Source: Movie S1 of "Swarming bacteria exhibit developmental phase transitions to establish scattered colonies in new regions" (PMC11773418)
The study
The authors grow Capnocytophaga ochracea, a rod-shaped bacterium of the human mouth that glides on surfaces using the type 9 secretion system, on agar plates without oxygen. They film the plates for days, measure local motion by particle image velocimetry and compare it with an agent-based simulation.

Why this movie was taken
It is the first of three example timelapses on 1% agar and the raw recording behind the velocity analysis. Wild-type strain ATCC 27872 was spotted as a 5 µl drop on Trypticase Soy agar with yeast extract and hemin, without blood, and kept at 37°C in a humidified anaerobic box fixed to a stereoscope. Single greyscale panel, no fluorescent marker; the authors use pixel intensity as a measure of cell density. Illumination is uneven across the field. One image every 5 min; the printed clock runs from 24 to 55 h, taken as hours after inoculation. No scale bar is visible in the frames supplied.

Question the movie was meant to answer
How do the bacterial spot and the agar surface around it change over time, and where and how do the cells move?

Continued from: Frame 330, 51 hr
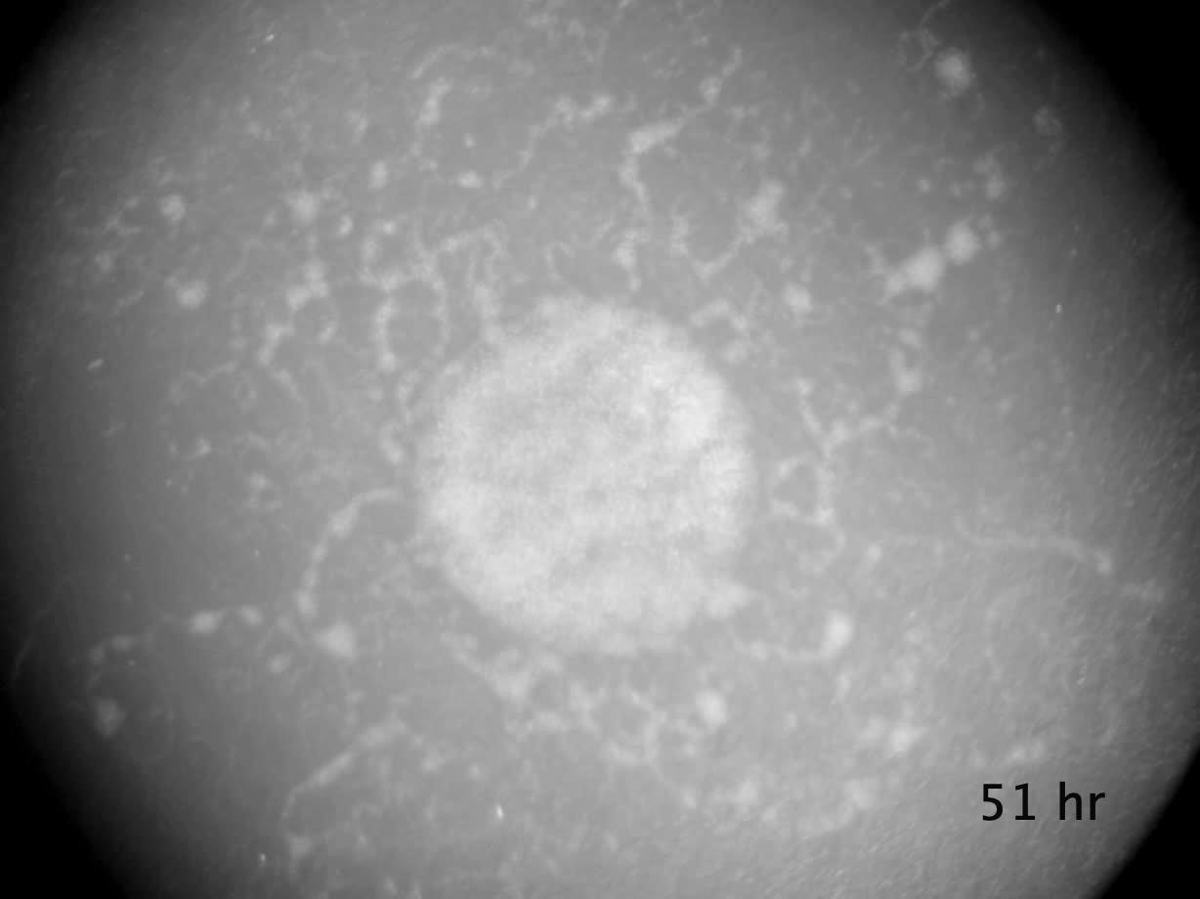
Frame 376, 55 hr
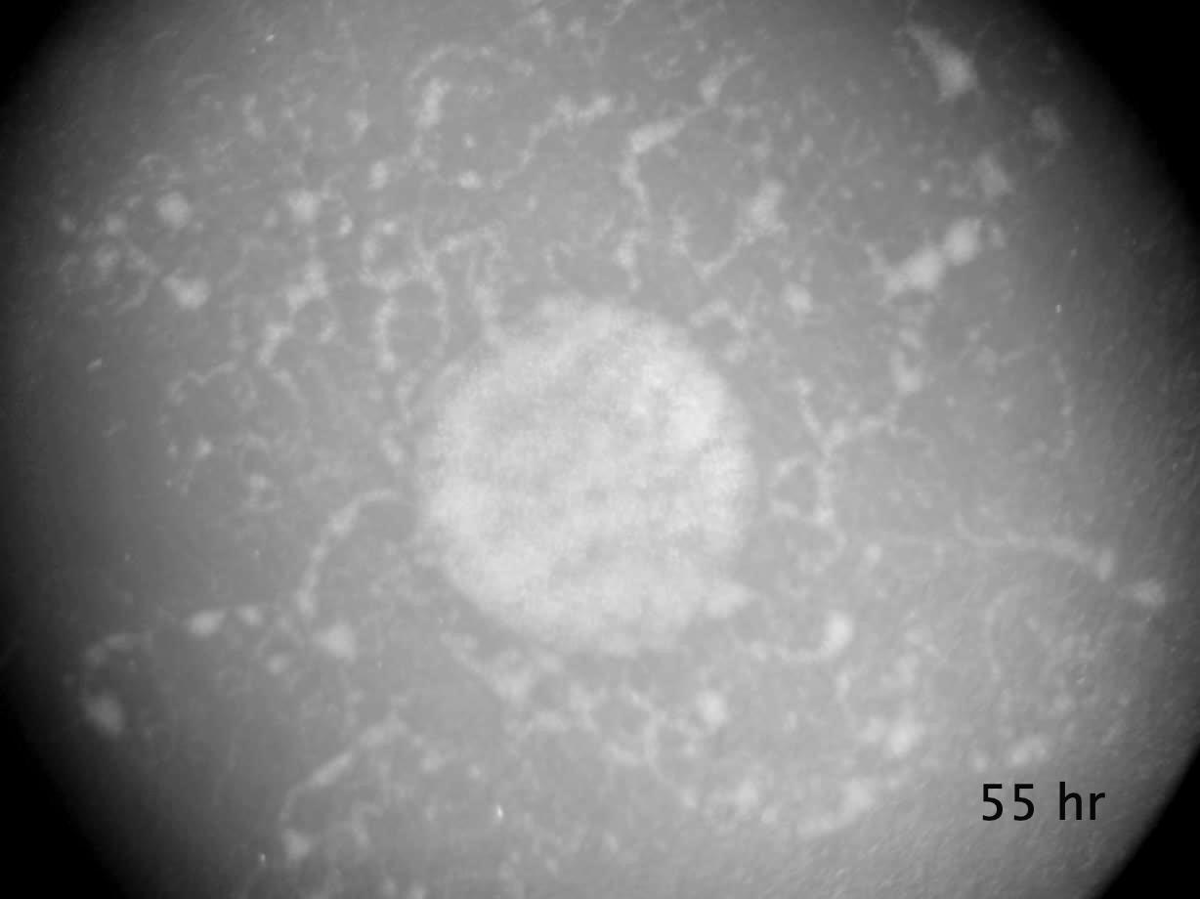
The cells are still filling in the outer agar, where older clumps gain biomass and recently formed streams turn into beads. Out beyond the colony's branching line, the faint thread thickens into a row of beads, and the arc facing the lobed side becomes a clearer, broad curve without any visible link to the colony. This again fits sparse gliders aligning locally as division raises their density.

The long stream on that side keeps its path, but the small clump beyond its tip thickens steadily in place. Cells may be arriving along the stream and stalling, though division there would look the same. Another peripheral clump gains a tapered extension away from the colony: the gap between it and a small neighbouring ring fills, and the two merge. A clump can therefore enlarge by taking in nearby groups, though some of its own cells could also be moving out.

The rooted arc's outermost arch drifts on into the dark edge of the field and is almost gone from view, while the faint loop between its beads and the nearby clump grows clearer. Little rearrangement is now visible within about half a colony diameter of the rim. Inner loops and the colony barely change, leaving visible reorganisation mostly peripheral at the end of the recording.

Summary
*Capnocytophaga ochracea* cells formed two populations that behaved differently: a packed colony and a sparse outer population. The colony widened by roughly 10% between 24 and about 35 h, its outer parts sliding outward around a fixed centre, then almost stopped. Its dense and thin patches persisted, with fading contrast. Outside it, a few small clumps at 24 h were joined by threads and arcs by 27 h, within a very faint layer whose edge advanced from roughly half to 0.7 of a colony diameter beyond the rim by 31 h. From 27 to 35 h one wavy group travelled bodily outward, slowing, while others lengthened from fixed bases. By 39 h streams had mobile outer parts and nearly fixed inner clumps. From 43 to 55 h older streams broke into stationary, thickening clumps as new streams, arcs and small rings arose farther out.

Probably type 9-driven gliders align on meeting and move as bands, while division raises their density until crowding traps many of them. Single cells, adhesins and divisions are not resolved, so this mechanism comes from related gliders and inference.

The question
Partly answered. The spot changes little after about 35 h (compare 31, 39 and 55 h), whereas the surrounding agar turns from nearly bare to a patchy network of streams, loops and clumps. Movement is a zone that travels outward and leaves quiet behind it: the colony's outer half and nearby groups at 24–31 h, travelling bands at 27–39 h, and mainly the far periphery by 51–55 h, when little rearrangement is visible within about half a colony diameter of the rim. Cells appear to move as narrow, often curved bands that leave clumps behind.

The movie does not show individual paths, speeds in real units, rotation within loops, or where the outer cells came from. Growth and movement remain mixed in the brightness changes.

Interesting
First, many streams have no visible link to the colony, yet the early ones lie in or at the edge of a faint layer surrounding it. The layer may be a thin sheet of cells that left the colony or the drop earlier and condenses locally; I am moderately sure. Spreading fluid could also brighten the agar. High-magnification imaging of sparsely fluorescent cells, if anaerobic-compatible labels work, would separate these.

Second, curvature may be biased. Followed from root to tip, most of the clearly curved streams I traced bend counterclockwise as displayed, with at least one clear exception; the sample is small and the viewing side unknown, so confidence is low. *F. johnsoniae* turns left at colony edges and *C. gingivalis* swarms in counterclockwise vortices (PMC9127263). Rings could be tight versions of such turns: by 47 h a far ring had filled while a nearer one and loops beside the colony stayed open. Tracking cells from a known side, with gliding-defective mutants as controls, would test this.

Third, the colony nearly stops widening while outer clumps keep thickening. Local nutrient depletion, inhibitory products or strong cohesion could restrain it; I have low confidence in any one. Fresh medium supplied locally, viability staining and growth reporters across the rim would test this.

